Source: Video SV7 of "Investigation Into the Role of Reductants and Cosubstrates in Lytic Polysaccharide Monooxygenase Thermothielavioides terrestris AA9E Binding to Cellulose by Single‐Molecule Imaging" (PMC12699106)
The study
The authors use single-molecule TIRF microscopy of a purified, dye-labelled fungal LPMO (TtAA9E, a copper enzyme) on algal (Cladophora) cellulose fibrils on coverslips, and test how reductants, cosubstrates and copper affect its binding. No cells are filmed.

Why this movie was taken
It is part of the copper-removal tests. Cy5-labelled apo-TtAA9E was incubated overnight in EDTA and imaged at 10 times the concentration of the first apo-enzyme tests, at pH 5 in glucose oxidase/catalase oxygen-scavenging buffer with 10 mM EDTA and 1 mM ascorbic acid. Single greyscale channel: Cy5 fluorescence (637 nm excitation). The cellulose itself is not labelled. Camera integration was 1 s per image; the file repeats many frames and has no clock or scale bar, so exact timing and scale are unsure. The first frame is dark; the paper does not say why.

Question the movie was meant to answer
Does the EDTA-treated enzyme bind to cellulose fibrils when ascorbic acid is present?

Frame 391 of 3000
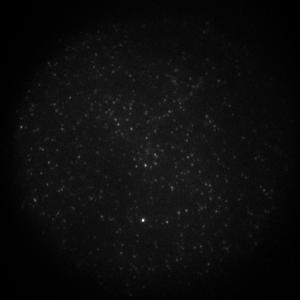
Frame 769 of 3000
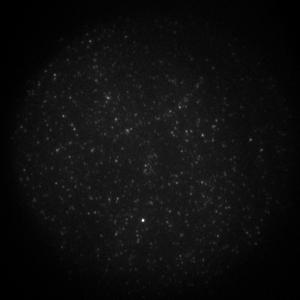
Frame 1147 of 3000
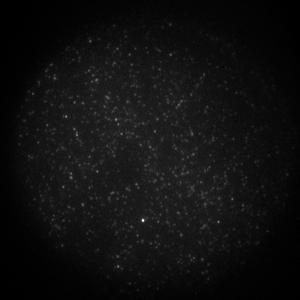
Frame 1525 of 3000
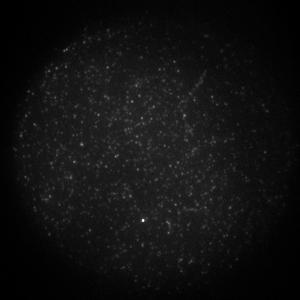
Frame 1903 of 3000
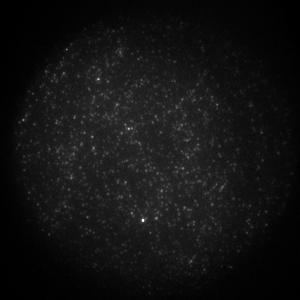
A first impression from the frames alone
EDTA-treated enzyme repeatedly lines one bent path, sometimes smoothly and sometimes as points. Frames: the same path appears as separate points (frames 599 and 685), as a thin continuous streak at its upper right end (428, 856, 1455, 1525, 2995), and as broken pieces in between. Notes: averaged images never lose it and spot density is two to three times that of its flanks. Established knowledge: AA9 enzymes have a flat cellulose-facing surface, so copper need not be the only anchor. Inference: the smooth state could be many visits too short to resolve in 1 s, dense stationary molecules, or molecules sliding along the fibril. A change between these states would be informative about binding without copper.

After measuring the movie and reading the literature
Faint enzyme line traces one known cellulose bundle
The bent line in the movie is one thick cellulose bundle sparsely coated by labelled enzyme; how dotted or smooth it looks varies over one continuous range with no sign of two marked binding modes, and the line is also there, fainter, without ascorbic acid.

What could not be tested comes first: no enzyme-free movie and no metal analysis of this sample were available, so neither the cause of the binding nor its copper state is shown.

The bent row is one cellulose bundle. SV8, the same field after adding Cel7A, shows the bundle in that shape, and SV7 aligns to it with one offset in both halves. The strip is 25% brighter than its flanks, beyond 1216 of 1216 shifted copies. Spot density on it starts at three times that of the flanks and falls to 1.9 as glass fills. Arrivals and long stays are commoner on the strip, so a good part of it is bound enzyme.

The looks do vary. Over the whole path, both 'point' frames are among the most uneven and three of five 'smooth' frames among the more even; two 'smooth' frames are not. But unevenness forms one continuous distribution. Adding an artificial smooth state at 60% strength would have been seen; a mild one would not. Shared brightness changes occur equally on glass. Kymographs show upright bars and brief dots. The sliding test excludes only about 50 or more fast movers, because the real movie varies from window to window; slow, rare or sub-exposure motion is untested. An AFM study found other LPMOs immobile on cellulose, 0 of at least 400 moving. Molecules at varying density, blurred by the optics, remain the simplest reading, by inference.

The paper reports this trace as 'the faintest trace' and ascribes it to copper left after EDTA, although its supplement table scores the movie as no binding. Figure 3D hides it at matched brightness.

SV6, without ascorbic acid, carries the line as well: 16% above flank, beyond 1367 of 1367 shifted copies, from its first frames. I first thought that its small ascorbate response set it apart. It does not: with one spot counter the rise is 1.15 to 1.38 times here and 1.10 to 1.41 times in the less depleted pair. Brightness suggests a weaker response, but file scaling is unknown. Bulk work found apo-LPMO binding not enhanced by ascorbic acid, which neither proves nor excludes copper-free binding here.

So the line is ordinary and already reported; marked two-mode behaviour is not supported; the remaining value is that the no-ascorbate movie is not blank, in one field.

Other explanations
1. Sliding: about 6%. For: streaks; the test misses small numbers. Against: no diagonals; 50 fast movers would show; AFM saw 0 of at least 400 LPMO molecules move.
2. Distinct state of unresolved brief visits: about 7%. For: 37% of 407 path spots last one kept frame. Against: flanks 53% of 1817; no two-state distribution at 60% strength or more.
3. Scatter, autofluorescence or leftover dye as main source: about 6%. For: a static part exists (5th-percentile excess 3.4 against median excess 8.6); no enzyme-free control. Against: excess arrivals and fluctuation on the path; SV6 spots do not visibly persist into SV7 (a weak registration).
4. Fibril bobbing or focus change: about 4%. For: shared brightness changes. Against: same on glass; two path segments uncorrelated, r -0.06.
5. Copper-free binding as the source of the line: about 15%, compatible with the main explanation. For: line present without ascorbic acid. Against: by the same spot counter the ascorbate response is no weaker than in the less depleted pair; EDTA-resistant holo-enzyme suffices.

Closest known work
Nearest: PMC12699106 (source; opened in passages) reports this faint trace in this movie. Left as new: only counts, the no-ascorbate line in SV6 measured against shifted copies, and the absence of a marked two-state pattern.
PMC5798298 (opened in passages): apo-LPMO9C 'did not show enhanced binding' to PASC with ascorbic acid. Differs: bulk, other enzyme and cellulose; its figure and basal apo level not seen.
PMC5638905 (opened in passages): LPMO immobile while adsorbed, AFM. Differs: copper-loaded enzymes, nanocrystals.
PMC6969433 (opened in passages): same method; CBM-less Cel7A binds glass abundantly and some fibrils appear only when 2500 frames are summed. Differs: a cellulase.

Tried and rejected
Two-state test with injected smooth states: none at 60% strength or more; 30% invisible; SV6's upper-right segment insensitive. My first claim that the reader's frames do not separate rested on the upper-right part only; on the whole path 5 of 7 fit, so it is withdrawn. My first claim that 20 movers would be noticed is weakened to about 50, since windows of the real movie span 0.19 to 0.38. Coordinated brightness looked special to the path but glass does the same. SV6-to-SV7 spot registration vanished on recomputing; SV6's placement rests on shape match, the shifted-copy null and weakly other fibrils (p 0.039). A weaker ascorbate response was rejected with a matched spot count. Frame-to-frame drift: none within SV6 or SV7. One script failed on a print error.

